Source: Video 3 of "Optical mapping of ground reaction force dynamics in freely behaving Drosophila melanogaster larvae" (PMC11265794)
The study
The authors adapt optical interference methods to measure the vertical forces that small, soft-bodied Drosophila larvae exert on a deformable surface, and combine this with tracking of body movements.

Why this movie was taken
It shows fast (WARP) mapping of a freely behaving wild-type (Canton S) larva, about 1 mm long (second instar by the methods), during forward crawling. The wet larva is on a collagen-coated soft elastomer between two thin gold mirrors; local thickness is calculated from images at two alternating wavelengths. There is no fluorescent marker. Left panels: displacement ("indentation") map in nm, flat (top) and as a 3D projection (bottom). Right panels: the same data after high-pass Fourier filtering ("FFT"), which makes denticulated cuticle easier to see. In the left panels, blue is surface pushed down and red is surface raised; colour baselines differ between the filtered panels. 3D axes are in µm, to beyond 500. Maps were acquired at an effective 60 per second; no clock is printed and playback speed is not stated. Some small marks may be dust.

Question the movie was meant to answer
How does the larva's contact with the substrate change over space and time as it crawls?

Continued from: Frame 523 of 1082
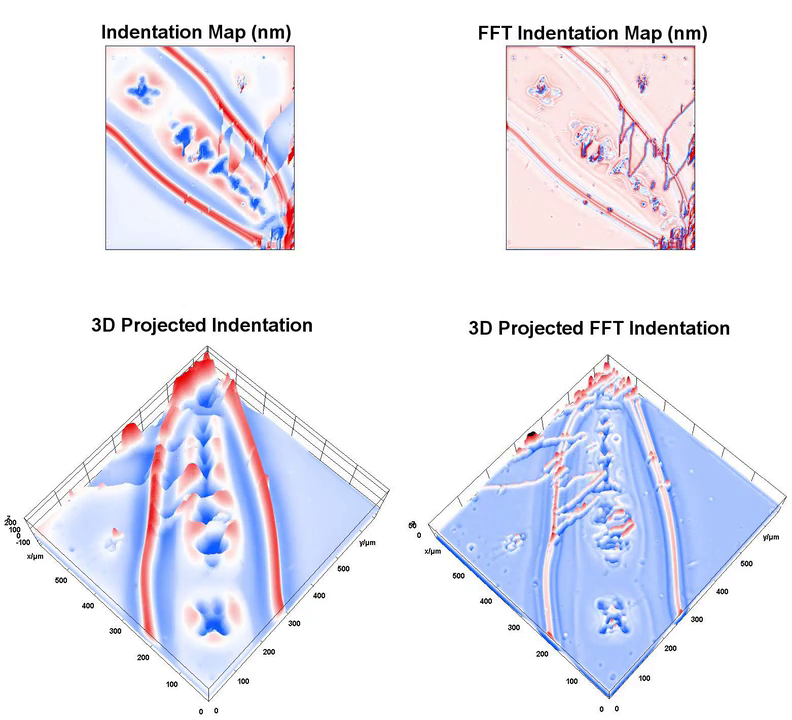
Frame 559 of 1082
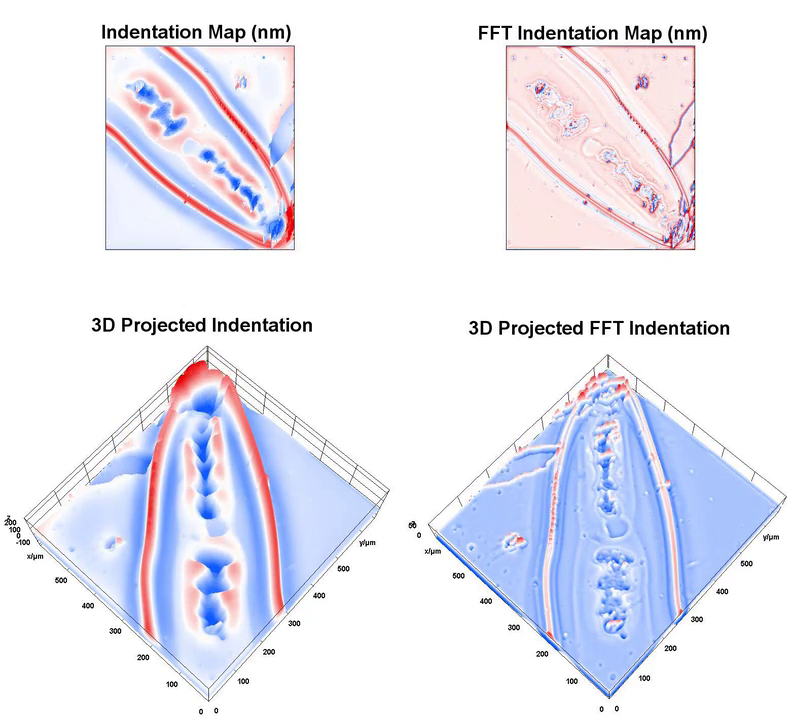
The larva carries its first wave from the tail into mid-body by replanting segments behind the lifted zone about as fast as it peels them off in front. The rear edge of the tail contact barely moves while its four-armed press extends headward, first broadening and then gaining lobes with fresh denticle speckle. The tail thus probably stays as the brace while the next segments land against it, each newly planted one widening the anchor. This shows that the three-lobed contact I earlier assigned to the tail includes segments landing ahead of it.

Ahead of the gap, the broad press lets go from its rear edge, uncovering a smooth, speckle-free dimple about 40 µm across that stays put. It does not move with the body, so it is probably something fixed at that spot, such as trapped water or a local irregularity of the surface, rather than cuticle still in contact.

The anterior chain mostly holds its place, and the head's press becomes clearer, with the water-film ridge closing around it. The head is probably braced, but clearing calculation errors contribute to that clarity.

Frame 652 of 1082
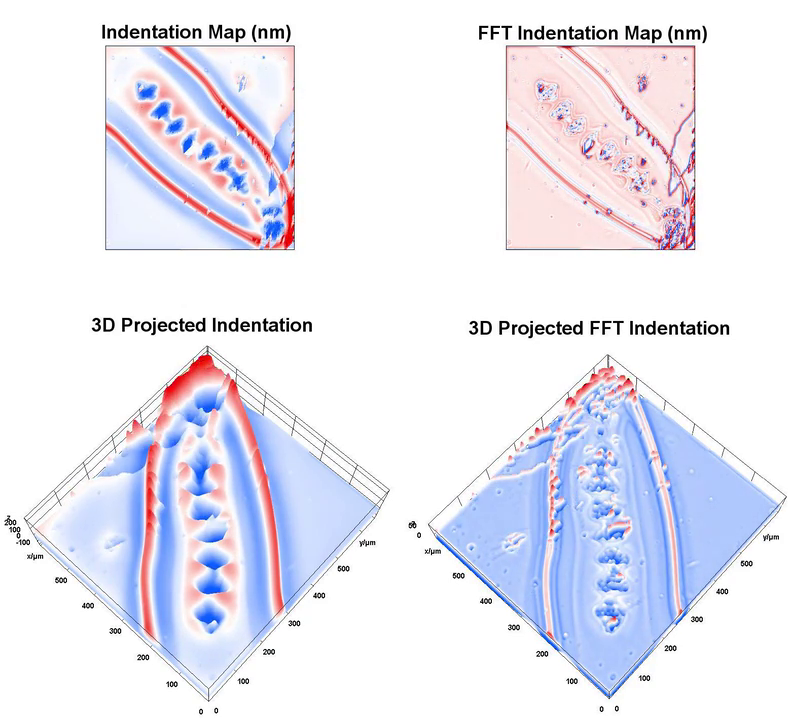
The larva finishes its first wave by peeling up the anterior footholds from back to front and replanting behind them until planted cuticle nearly meets the head. Early on, two footholds lighten together, so the stretch without firm contact widens to nearly 190 µm before landing catches up. The last press behind the head then travels roughly 100 µm headward, shrinking as it goes, and joins the head's contact, leaving only small dots. Anterior segments are probably squeezed toward the head as the wave pushes into them, so the last release is a forward shift rather than a lift in place. Fresh, speckled footholds advance across the cleared stretch.

Behind the front, the merged contact narrows between presses and becomes about seven separate footholds, consistent with segments relaxing and lengthening. The tail stays planted but loses its small rear extension.

The head keeps contact throughout, so the moving segments could be braced at both ends, though calculation errors obscure its depth and any mouth-hook grip. The passage repeats the earlier first wave posture by posture at one quarter of its pace, so this is a slowed replay, not slower muscle contraction.

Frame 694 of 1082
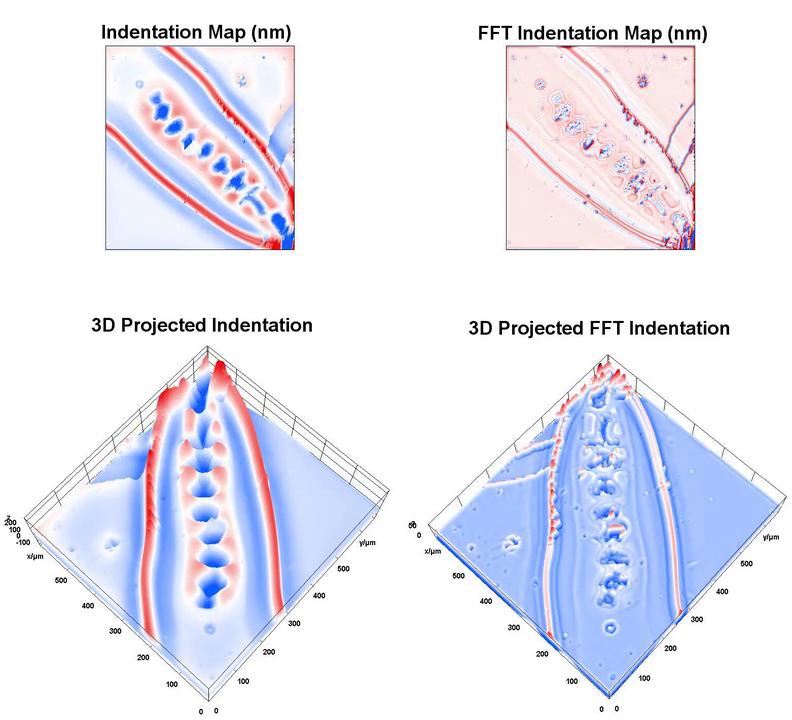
The larva finishes landing its first wave and, before the body settles, draws its tail in and pushes its head out for the next stride. The cleared stretch behind the head first shows only faint dots, then fills with a shallow, speckled foothold as an anterior segment takes load. Soon after, the head's broad contact lengthens into a deeper press running toward the field edge, and the water-film ridge around it opens. The head is probably extending forward, braced by the freshly planted segments behind it.

Over the same period the tail contact shrinks and shifts headward by some 30–40 µm until it nearly joins the next foothold, still lightly touching as it goes. It uncovers a stationary ring, probably residue of unknown kind. Mid-body footholds barely move. Head and tail advancing together over a planted middle fits the piston phase described in other work (PMC9199175), although the gut is not visible.

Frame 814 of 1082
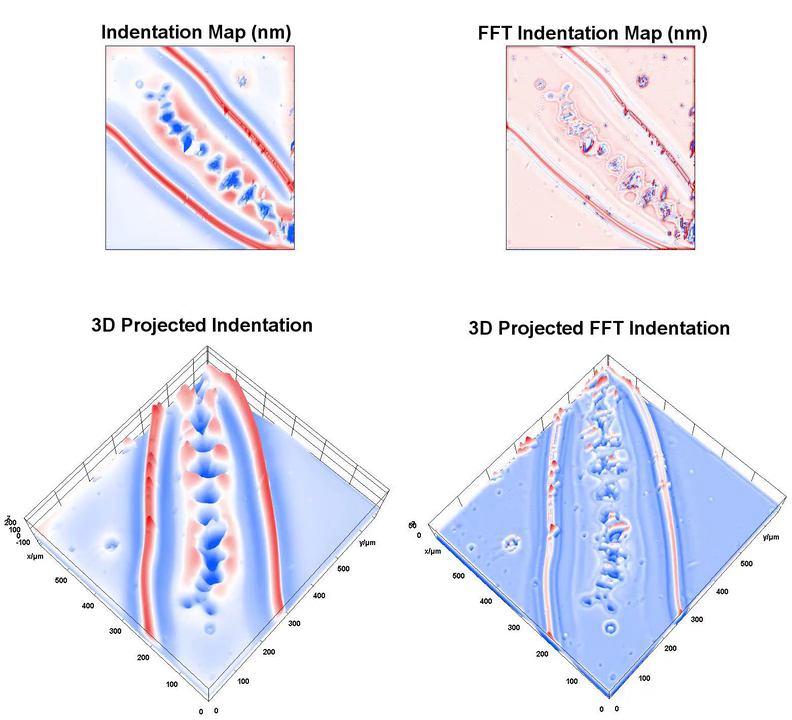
The larva gathers its tail for the second stride and touches its terminal cuticle down again while the mid-body stays planted. The rear press keeps fading against the next foothold. Early in the interval two separate dots appear behind it, first on one side of the midline and then on the other, so they are new touchdowns rather than remains of the press. They creep about 35 µm headward, join into a forked contact, loosen, and join again more firmly toward the end. The tail therefore probably tests or gradually loads paired terminal structures before committing to a plant. The fork forms beside and ahead of the unmoving ring. The footholds ahead crowd into an almost continuous strip, as expected if posterior segments shorten.

The head's contact weakens and strengthens more than once near the field edge, while its water-film ridge stays open beyond the view. The head may be probing or re-gripping, so my earlier picture of steady forward extension was too simple. Behind it, the shallow anterior contact resolves into deeper, speckled footholds, probably loading that lets the front brace the coming wave, though calculation errors persist there. No lifted gap has opened.

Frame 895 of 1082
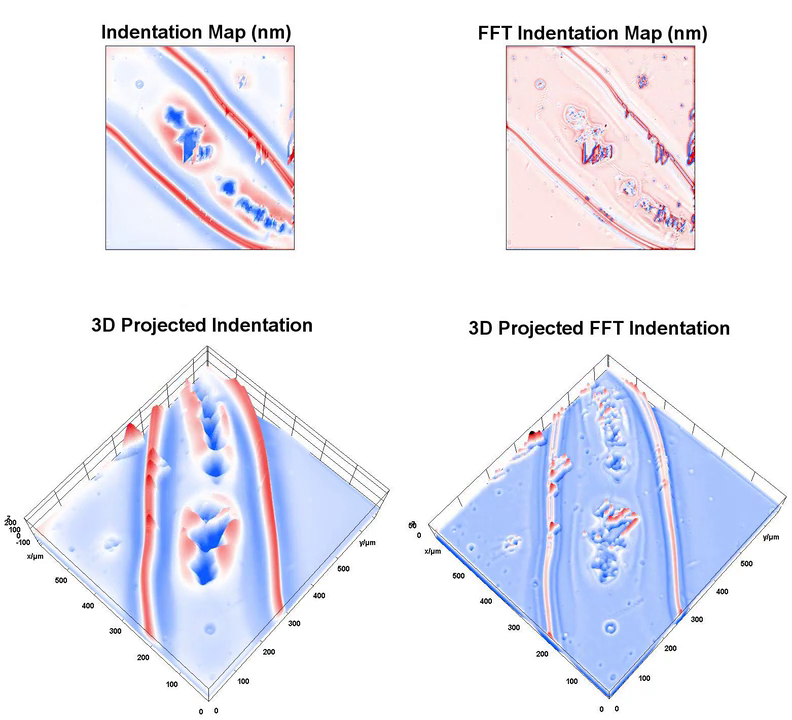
The larva swings its tail about 80 µm headward, plants it, and then carries its second wave from this anchor into mid-body. The forked contact moves up and deepens into an isolated press with a raised rim, while the press next to it slides forward and merges with the foothold ahead. Only after the tail has loaded does that crowded strip let go, within a few frames and faster than the tail loaded. Brace before lift is clearer here than in the first stride, where the two overlapped.

The tail contact then extends headward as the next segments land against it. Its rear arms lift away, so its centre settles about 30 µm farther forward before holding. A smooth, speckle-free patch uncovered by a released foothold lies at the same place, with the same shape, as in the first stride, so it probably belongs to that spot on the substrate. Sharp breaks make the newest contact's depth unreliable.

Ahead of the gap, footholds shrink and release in turn. Nearer the head, separate broad presses become a narrow, nearly continuous strip once the gap reaches mid-body. Anterior segments are probably compressed or tilted as the wave pushes toward them, so my earlier picture of anterior footholds simply holding was too static.

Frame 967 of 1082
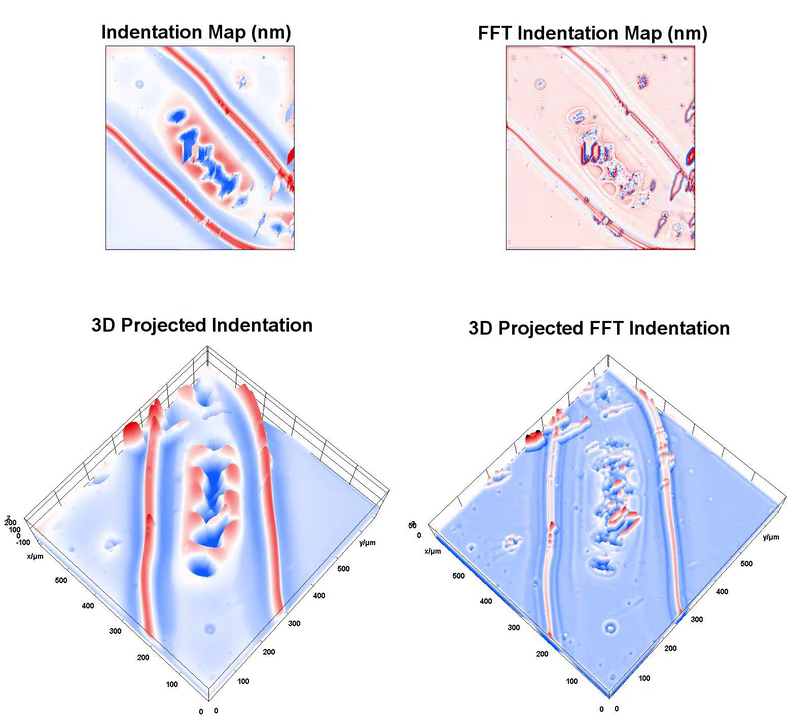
The larva carries its second wave into the anterior body, and release now outruns replanting, so the lifted zone widens from about 100 to 165 µm before landing starts to catch up. The foothold at the front of the gap shrinks to a smooth ring, then a faint dot, while sliding up to 90 µm headward. It is therefore probably cuticle still lightly touching as it is pulled forward, not water left behind. The chain ahead withdraws toward the field edge until only a small press remains. Planted cuticle advances more steadily behind, adding denticle speckle as segments land. The nearly constant width I described in mid-body does not hold here. Several anterior segments may be lifted or only lightly loaded together, possibly because the wave is pulling the front of the body up.

The tail holds its place, but its lobed press rounds into a compact oval and gradually parts from the contact ahead. Raised substrate becomes scalloped beside the longer planted strip, suggesting that separate segmental footholds are starting to emerge as rear segments relax.

The small anterior press could help brace the front, but late, sharp calculation errors leave its load and any head grip uncertain.

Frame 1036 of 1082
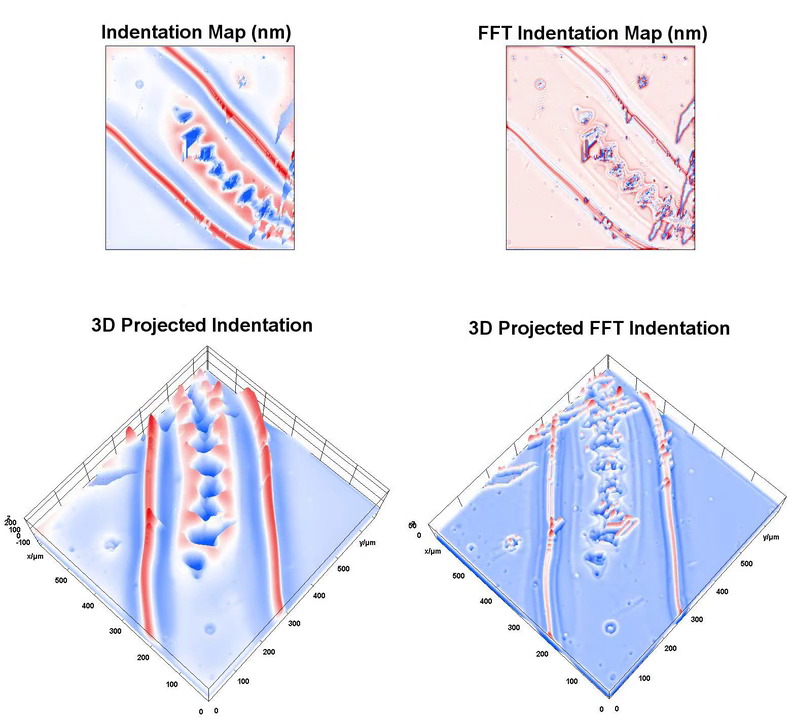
The larva finishes landing its second wave within view, setting down anterior segments one after another while the rear segments settle onto separate feet. The small press near the head shrinks to a dimple and disappears toward the field edge before planted cuticle reaches it, so my suggestion that it helped brace the front does not hold for the end of the stride. Any anchor there must lie outside the view.

As the planted front advances, faint fine dots appear ahead of it, and deep speckled presses later occupy that stretch. Denticles probably touch lightly first, then take load as the segment is pressed down.

Behind the front, the merged strip divides into a regular row of narrow footholds with raised substrate between them, while landing is still under way. Relaxation therefore probably follows closely behind contraction instead of waiting for the wave to end. The tail press creeps nearly 20 µm headward and becomes smaller, more pointed and lighter, perhaps the start of the next unloading. Calculation errors obscure the newest contacts.

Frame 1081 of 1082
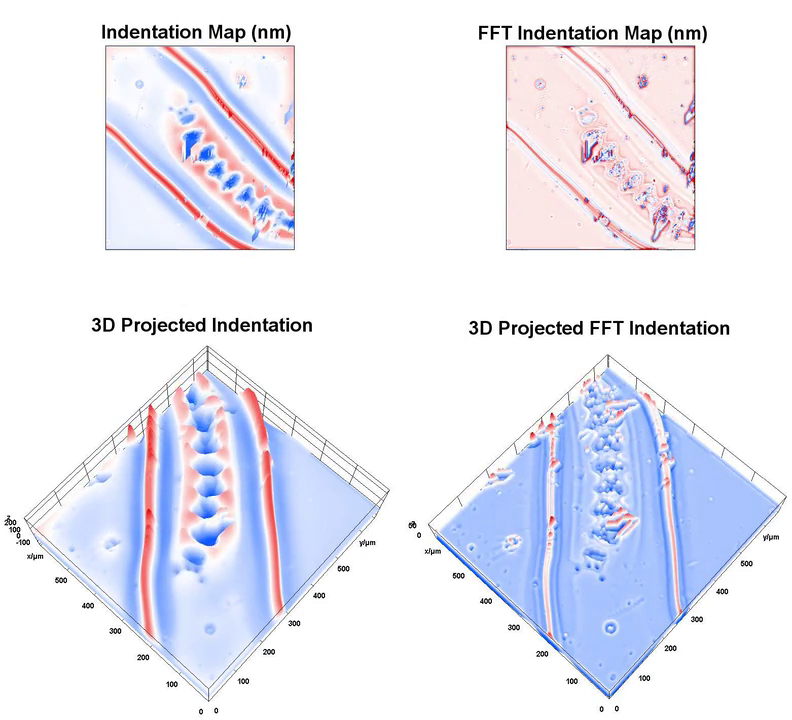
The larva ends the record unloading its tail for a third stride, while the planted segments ahead hold. The pointed tail press first broadens slightly, then fades to a shallow outline in almost the same place, so load drops before any clear draw-in. Faint dots appear behind and beside it while it is still pressing. They are probably small points of terminal cuticle touching as the tail tip tilts or rolls, although water dimples remain possible. Similar dots grew into the forked contact in the second stride, so they may be the start of a new tail brace.

The next foothold stays deep and is probably the interim rear anchor. Mid-body footholds keep their places and speckle, and toward the head the contacts become more distinct, partly because calculation errors clear. No lifted gap opens. The movie therefore shows two passing waves and the preparation for a third; whether the head, outside the view, re-anchors first remains unanswered.

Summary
The larva crawls as a soft, fluid-filled body gripping through segmental footholds. At rest about ten discrete presses, roughly 65 µm apart, support it (frames 124, 364). In each stride the tail draws in and replants. A lifted zone then travels from tail to head as segments release in front and land behind it. Merged contacts afterwards separate into regular presses, probably as segments relax.

The first wave runs through frames 157–199 and the second through 226–292, in a pass whose opening card says real time. Frames 364–1081, after a card giving 25% speed, are the same strides at exactly one quarter pace: the first about 427–694, the second about 694–1036. The tail replants about 80 real-time frames apart; seconds depend on the file's frame rate, which is not stated (about 2.7 s if it is 30 per second). Tail unloading for a third stride ends both passes (301, 1081). The tail tip moves about 100 µm in the first stride and the tail press about 120–130 µm in the second, nearly two foothold spacings. In other work, segmental muscles driven by ventral nerve cord circuits produce this wave; neither is visible here. A side-view companion movie of a wild-type larva shows denticle-bearing protopodia bunching and leaving the surface as a wave passes, and denticle bands are known to fold into the cuticle during peristalsis (PMC6636753), so release may combine lifting with folding.

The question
The movie answers it clearly for tail and mid-body, and partly overall. Contact is a chain of discrete footholds that release and reload in tail-to-head order. The tail touches down first and becomes the rear anchor; it is firmly loaded before release in the second stride (834–845), whereas loading and release overlap in the first (497–525). The lifted zone, about 100 µm long in mid-body, crosses it (172, 259, 559) with anterior footholds planted ahead, and reaches the anterior body (652, 967), while new speckled contacts form behind. Presses often slide headward as they unload. The planted row is restored by 694 and 1036.

Head contact stays unresolved because the head leaves the view and calculation errors persist there. The evidence is one larva and two strides, since the replay adds detail but no independent events.

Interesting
1. The tail loads as a forked contact that begins as separate paired touchdowns (711–811), swings forward and then deepens (523, 834). Terminal cuticle may serve as a multi-point brace. I am fairly confident of the sequence in the second stride, less of the structure. Imaging the tail from below during force mapping, or ablating terminal structures, would test it.

2. In both strides release outruns replanting for a time, and the stretch without firm contact widens to about 190 µm (579–585) and 165 µm (953–959). Ahead of it, anterior contact shifts headward. Segments may be raised as a unit, or be squeezed forward with contacts too light to register. Confidence is moderate for the widening, low for the cause. Side-view imaging with muscle calcium imaging over many strides, in a wider field, would separate these.

3. Two kinds of speckle-free mark appear. Small dimples slide forward as they fade, so they are probably cuticle in its last light contact. A larger dimple recurs at one spot in both strides (559, 859), and a ring uncovered by the tail stays unchanged to 1081. These are fixed to the substrate; trapped water, residue or a surface irregularity would all fit, so they do not show capillary adhesion. Mapping the surface before the larva arrives and labelling the water film would tell them apart.

